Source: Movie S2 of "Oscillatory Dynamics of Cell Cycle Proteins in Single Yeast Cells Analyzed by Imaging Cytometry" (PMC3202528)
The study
The authors film budding yeast (Saccharomyces cerevisiae) strains, each carrying GFP fused to one of 16 cell cycle regulators, and measure fluorescence in single unsynchronised cells to profile protein abundance and localisation.

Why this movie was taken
It is the example for the strain in which GFP is fused to the C-terminus of Cln2, a G1 cyclin. Cells grow under a thin agar slab of synthetic complete medium with 2% glucose at 30°C. Single panel: phase contrast appears in grey and GFP in green (our reading of the frames; the caption does not say). Green reports Cln2-GFP plus autofluorescence and background. 60× objective, 100 ms GFP exposure; probably a single autofocused plane, not a z-stack. The methods give 5-minute intervals for up to 5 h, but no clock is printed and the interval in this 41-frame file is not confirmed. No scale bar.

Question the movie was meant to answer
Does the green signal in individual cells change or stay constant over time, and how does it relate to budding?

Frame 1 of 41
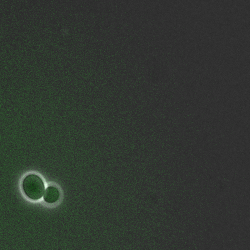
A budding yeast mother and its smaller partner, either a large bud or a newly separated daughter, start this movie, and their descendants will supply the single-cell histories. In yeast generally, the kinase Cdc28 drives the cell cycle by binding successive cyclins. Late in G1, growth and Cln3-Cdc28 relieve Whi5's inhibition of the transcription factor SBF, which switches on CLN1 and CLN2. Cln2-Cdc28 then reinforces that transcription, commits the cell at Start and helps polarise actin and secretion toward the bud site. From other work, SCF-Grr1 targets phosphorylated Cln2 for rapid destruction, and mitotic Clb-Cdc28 shuts SBF off, so Cln2 would be expected to peak around budding and then fall. The movie tests whether the fusion protein does this in unsynchronised cells; slow GFP maturation or a stabilising tag could flatten the pulse.

The pair is joined at a tight constriction, and the partner is already a sizeable fraction of the mother, so the mother is well past bud emergence. Without a nuclear or septum marker, late budding and recent division cannot be separated. Both cells show only faint, diffuse signal, with no convincing nuclear or bud-neck enrichment. Autofluorescence and the uneven background could account for much of it, so Cln2 is probably low, but one frame cannot establish that.

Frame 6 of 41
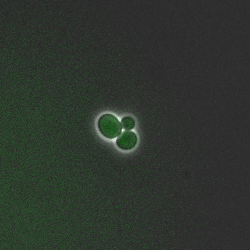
The mother has passed Start again and begun a new cycle. No bud is visible through frame 3, a small one appears in frame 4 beside her junction with the earlier partner, and it reaches over half her diameter by frame 6. This makes the partner a daughter that has separated or was about to, settling the opening ambiguity. Budding next to the previous division site fits the axial pattern known from haploids, although the bud touches both cells, so its parentage is inferred. The daughter enlarges without an obvious bud of her own, probably still in the longer, size-controlled G1 typical of small daughters.

Cln2-GFP rises clearly in the mother, peaks in frames 4–5 as the bud emerges, and is slightly lower by 6. Her signal above the local background more than doubles, fitting SBF-driven accumulation around budding. The daughter shares the first step, from frame 1 to 2, which may be partly focus, but then stays nearly level while the mother climbs, so much of the mother's rise is her own. The signal is mostly diffuse. Such rapid bud growth hints at intervals longer than 5 minutes.

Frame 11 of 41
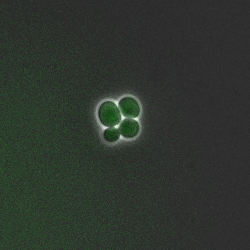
The daughter has now passed Start, about four frames after the mother: she is unbudded in frame 7, has a small bud in frame 8, and by frame 11 that bud exceeds half her diameter. Such a lag is expected in yeast, where small daughters must grow longer before Cln3-Cdc28 overcomes Whi5. Her bud also strengthens the assignment of the earlier one to the mother, since a cell normally makes one bud per cycle. The mother's bud has grown to about the daughter's size, so she has probably reached division, though separation cannot be confirmed.

Cln2-GFP peaks in the daughter at frame 8, just as her bud emerges, and falls by about a third by frame 11. The mother does the opposite: she dims from frame 6 to 9 as her own bud grows, then brightens through 10–11. Because neighbours move in opposite directions in frames 10–11, shared focus or illumination cannot explain it. The pattern fits SBF-driven synthesis followed by Grr1-dependent destruction, and the mother's new rise suggests her next G1. The new bud's dimness may simply reflect its thinness. Signal is mostly diffuse, without convincing nuclear enrichment.

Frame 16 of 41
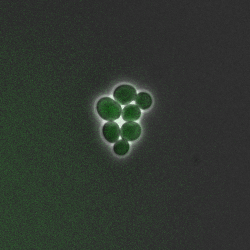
Three cells have passed Start in close succession. One bud appears among the mother and her two larger neighbours in frame 12, a second emerges on one neighbour in frame 13, and a third, barely visible in frame 13, is clear beside the other neighbour in frame 14. The simplest assignment is one bud each to the mother, her recent daughter and her first daughter, though crowding makes parentage inferential. The recent daughter's budding implies that she has completed division. The first daughter's earlier bud enlarges but stays unbudded, consistent with a small-cell G1.

Cln2-GFP now shows offset pulses. The recent daughter peaks in frame 12, one frame before her bud, and loses over a third of her signal by 16. The first daughter rises through 13, peaks in 14 as her bud becomes clear, and falls back by 16. These staggered peaks favour SBF-driven synthesis and Grr1-dependent destruction over a shared illumination change. The mother's rise at frames 10–11 fits her frame 12 bud. She dims to frame 14 and brightens again in 15–16, about five frames after her previous peak, so she is probably entering another G1. Localisation stays mostly diffuse.

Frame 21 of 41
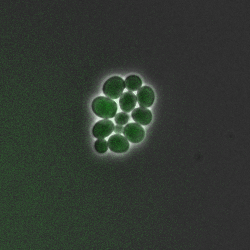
Another round of Starts takes the microcolony from seven to twelve visible cell bodies: two central buds appear in frame 17, two outer ones in frame 19 and a fifth by frame 21. Their growth pushes older cells outward, so parentage in the crowded centre is inferred.

The Cln2-GFP pulses now repeat within single cells. The largest cell, the probable mother, and the smaller cell across the central gap are bright just before the frame 17 buds, then dim by 19. The uppermost cell, which pulsed at frame 12, peaks again in frame 18 and fades after a bud appears beside it. Two lower cells brighten in frames 18–20, around nearby budding. Because some cells brighten while others dim, shared illumination cannot explain the pattern; SBF-driven synthesis followed by Grr1-dependent destruction probably can.

The mother brightens again in frames 20–21, perhaps before another bud. Her peaks at about frames 11, 16 and 21 are evenly spaced, as expected if each new G1 restarts synthesis. Signal is mostly diffuse, but at her peaks a brighter patch stands out inside her. Without a nuclear marker it could be nucleus or vacuole-free cytoplasm.

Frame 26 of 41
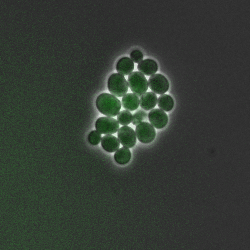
Several cells pass Start again, and repeated cycles within single cells now support periodic Cln2. Seven more buds appear: two in frame 22, three in 23 and two in 24, giving about 19 visible cell bodies. The lower-left cell is the clearest case: Cln2-GFP peaks in frame 24 as a small bud appears on its exposed side, stays high in 25 and falls by 26 as that bud enlarges. The probable mother, bright in frame 21, acquires an adjacent bud in 22, as anticipated, dims through 24 and brightens again by 25–26. Her loss and recovery of signal would be expected if Grr1-dependent destruction and SBF shutoff end each pulse and the next G1 restarts synthesis.

Two interior cells also brighten in frame 26, perhaps approaching Start, while new buds remain mostly dim. Growth from two to about 19 bodies in 25 intervals would imply an implausible 38-minute doubling time at 5 minutes per frame, so the actual interval is probably longer.

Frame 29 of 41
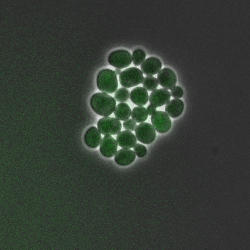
Another group of cells passes Start, and the predictions from frame 26 largely hold: cells with raised Cln2-GFP acquire adjacent buds and lose it. The probable mother, bright in frames 25–26, is already fading in 27, gains a faint adjacent bud in 28 and is dim by then. Her inner-side buds emerge out of focus, so that bud may have started earlier than it can be seen. The larger bright interior cell has a small bud beside it in 27 and is distinctly darker by 29, with the cell below it dimming too. Meanwhile the mother's upper neighbour and a right-flank cell brighten in 28–29, with tiny buds beside both by 29. This opposite timing fits local SBF-driven synthesis followed by Grr1-dependent destruction, although parentage is inferred.

About six new buds bring the colony to roughly 26 bodies. The mother's probable buds at frames 22 and 28 give a cycle of about five to six frames, implausibly only 25–30 minutes if frames were 5 minutes apart. One lower cell's ring-like signal in 27 accompanies a transient focus change and is not evidence of cortical Cln2.

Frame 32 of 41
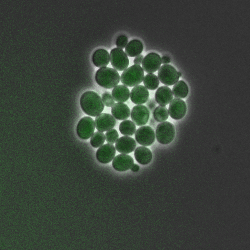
More cells have passed Start, taking the colony from about 26 to 35 visible bodies, and two predictions from frame 29 hold. The upper-left cell's tiny bud enlarges rapidly while its Cln2-GFP falls by frame 31; the right-flank cell likewise dims as its adjacent bud expands. The top cell brightens in 30 and gains a bud in 30–31, and two small bodies appear among the lower-left cells by 32.

A new set is rising: the large cell below the top cell goes from dim in 30 to bright in 31–32 as a small bud appears nearby, the bottom cell brightens in 31 before a bud shows in 32, and the exposed left-flank cell below the mother brightens in 32. This order fits SBF-driven Cln2 accumulation preceding or accompanying budding.

The probable mother brightens again in 30–31, with a small body beside her by 32. Her Cln2 peaks at about frames 16, 21, 25–26 and 30 are four to five frames apart, so another bud only four frames after the one seen at 28 is plausible, especially since inner-side buds are first seen late. Bright rims on crowded central cells probably reflect defocus, not cortical Cln2.

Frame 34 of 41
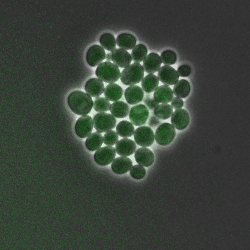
The post-budding loss of Cln2 expected from frame 32 now appears in two cells. The large cell below the top cell begins to fade in 33 and is clearly darker by 34, while the bud above it grows from a faint speck to over half a diameter. The bottom cell dims as its bud enlarges. Grr1-dependent destruction combined with SBF shutoff is the likely cause. The exposed left-flank cell, still bright in 33, also drops by 34. The upper-right pair's buds expand quickly, and both parents stay dim, though signal on that side is weak.

Other cells pulse meanwhile. The upper-left cell, last bright at frames 28–29, peaks again in 33 and is still raised in 34, when a tiny body appears just above it. An inner right-hand cell and the lower-right cell also brighten, and a small bud emerges near the former.

The probable mother dims, but a second small body surfaces beside her in 33, so which one is hers is unresolved. It is large by 34 and may have risen from below focus. About 39 bodies are visible. Stripes in the bright central cell suggest overlap or defocus, not Cln2 localisation.

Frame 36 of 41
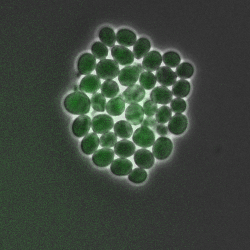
Cln2 pulses are ending in three cells that were raised at frame 34, while neighbours begin theirs. The upper-left cell dims as the tiny body above it swells to over half its width and pushes out to the colony edge by 36. The inner right-hand and lower-right cells also darken by 36, with small bodies enlarging nearby, though parentage there is inferred. Loss of signal as buds grow again fits SBF shutoff and Grr1-dependent destruction.

On the left flank, the largest cell, the probable mother, starts another pulse: dim in 34, she brightens in 35 and more in 36, five to six frames after her frame 30 peak. The cell above her climbs steadily over the same frames, and one at the upper-left edge jumps in 35 and stays high. By 36 two tiny bodies, probably new buds, lie along this edge, suggesting that at least two of these cells have passed Start. An inner lower cell also brightens beside small, blurred bodies.

Growth has probably begun stacking crowded central cells, so their patchy brightness is not reliable evidence of Cln2 level or localisation.

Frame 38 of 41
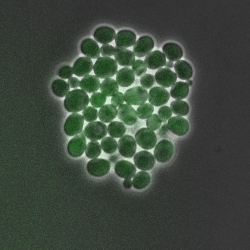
The left-flank cells have passed Start, as frame 36 suggested, and their Cln2 pulses are now ending. The two tiny bodies grow quickly, confirming them as buds, and a third appears beside them from frame 37, enough for one per cell, although parentage is inferred. The largest cell, the probable mother, darkens by 38; the cell above her stays high in 37 and then starts to fade. Two inner lower cells also lose Cln2-GFP as neighbouring bodies enlarge, again fitting Grr1-dependent destruction after budding.

Others move the other way. The lower-left cell brightens through 37–38 beside newly visible small bodies, and the cell above it follows in 38. A bottom cell brightens in 37, and a bud is clear beside it by 38. A lower right-flank cell also rises in 37–38, so the culture remains asynchronous.

At the right edge, a cell brightens modestly from 36 to 38 and carries a tiny new bud by 38, so a small Cln2 rise accompanies budding even there, where overall signal is weaker. The parent of a second small body at the upper right is unclear. The pale disc in one inner cell is probably its vacuole. About 50 bodies are visible.

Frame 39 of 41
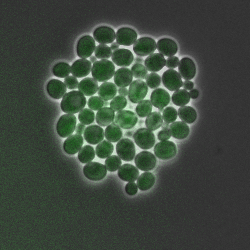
More right-flank cells have passed Start. The upper-right body has grown into a clear bud, and two buds now lie along the right edge where one was visible at frame 38. The cell carrying the first edge bud keeps the modest rise in Cln2-GFP it reached at 38, and a larger cell touching the second bud also became brighter by 38. A neighbour of the upper-right bud, slightly raised through 38, dims in 39. These changes are small because signal is weaker on that side, but they mean that budding there need not have occurred without Cln2. In yeast, Cln1 can also drive budding.

Elsewhere the rise is clearer. The lower right-hand edge cell brightens sharply, while the right-flank cell that peaked at 38 begins to dim. An inner right-hand cell, which had pulsed at about frame 33, brightens again, with a small projection at its lower edge, possibly a new bud. The lower-left cell dims only slightly while a neighbouring small body becomes clearer, so its fall is not yet convincing. The probable mother stays dim after budding.

Growth also jostles the crowded centre, so the striped bright cell there is poor evidence for Cln2. Nearly 60 bodies are visible, including several new tiny ones.

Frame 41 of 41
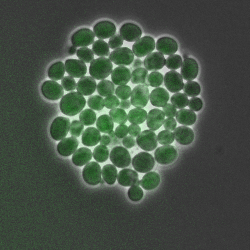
The colony ends with Starts still scattered among its cells, and two of them show Cln2 accumulating as a bud emerges. The upper-left cell brightens in frame 40 as a tiny bud appears on its outer side and stays bright in 41. The bottom right cell also brightens, with a speck beside it that may be a bud. The two lower-left cells now dim clearly by 41 as a small neighbour enlarges, completing the fall left open earlier. The probable mother, dim at 39, rises through 40 to 41, five frames after her last peak, entering her eighth visible pulse.

A far upper-right cell brightens with a tiny projection by 41, adding to the evidence that Cln2 rises on that weaker flank too. Central cells rearrange too much to track.

About 65 bodies from two means roughly eight frames per doubling, again too fast for 5-minute intervals. Overall, Cln2 fluctuates, usually rising around budding and falling during bud growth, consistent with SBF-driven synthesis and Grr1-dependent destruction, neither tested here. It remains mostly diffuse, sometimes with a brighter internal patch at the peak that cannot be assigned to the nucleus without a marker.

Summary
In budding yeast generally, growth and Cln3-Cdc28 relieve Whi5 inhibition late in G1, SBF switches on CLN2, and Cln2-Cdc28 helps commit the cell at Start and promote budding. SCF-Grr1 then destroys Cln2, while mitotic Clb-Cdc28 shuts SBF off.

Here a mother and her partner, faint and diffuse in Cln2-GFP at frame 1, grew to about 65 visible bodies by frame 41. The mother budded at frame 4 and her daughter at frame 8, each close to a clear peak of Cln2-GFP. Starts then spread out across the lineage, giving seven bodies by frame 16, about 26 by frame 29 and 39 by frame 34. Signal usually rose around budding and fell as the bud grew, with neighbours pulsing out of step from frames 8–11 onward. The probable mother, the largest cell throughout, pulsed eight times, peaking at about frames 4–5, 11, 16, 21, 25–26, 30 and 36 and rising again by 41: once every five frames or so. The colony doubled in roughly eight frames, so the unconfirmed interval is probably well above 5 minutes, perhaps 10–15. Crowding made parentage and brightness in the centre unreliable late on.

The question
Cln2-GFP changes over time in individual cells, typically rising just before or around bud emergence and falling within a few frames as the bud enlarges. The movie answers this well for the fluctuation, less so for its exact timing. The best evidence is the mother's repeated pulses, in which her signal commonly climbs by a third to two-thirds from trough to peak; the first daughter, peaking at frames 8, 14 and 20; the lower-left cell in frames 24–26; and the large interior cell below the top cell in frames 30–34. Opposite changes in neighbours argue against shared illumination or focus. Inferred parentage, sparse sampling, a slow overall dimming shared with the empty agar, and weaker signal on the right flank limit precision; small rises around budding were still detectable there. Synthesis and destruction are explanations from other work, not tested here.

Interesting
The first daughter budded four frames after her mother. The mother's next daughter took about nine frames from appearing as a bud to making her own, yet her later Cln2 peaks came only five to six frames apart, like the mother's. So the delay seems confined to a cell's first cycle. This could reflect small size or, as known in other work, Ace2 and Ash1 lowering CLN3 in daughters (PMC2756959). The order is fairly secure, but only two daughters are involved. Measuring volume at budding across lineages, with and without ACE2 and ASH1, would separate these.

At her peaks the mother often shows a brighter internal patch, weaker when she is dim. It might be nuclear Cln2, but vacuole exclusion or cell thickness could produce it, bright cells in general did not show a relatively stronger patch, and other work finds Cln2 mainly cytoplasmic (PMC3405998). Confidence is low. A nuclear marker and a z-stack would settle it.

Signal often persisted one to three frames into bud growth, as in the lower-left cell at frames 24–25. Untagged-context measurements put Cln2's half-life near 10 minutes (reported range 5–15; PMC5221467). If frames are 10–15 minutes apart, the persistence suggests continued synthesis after budding or a tag that slows turnover. Confidence is low to moderate. A translation-shutoff chase comparing tagged and untagged Cln2, with and without GRR1, would test this.

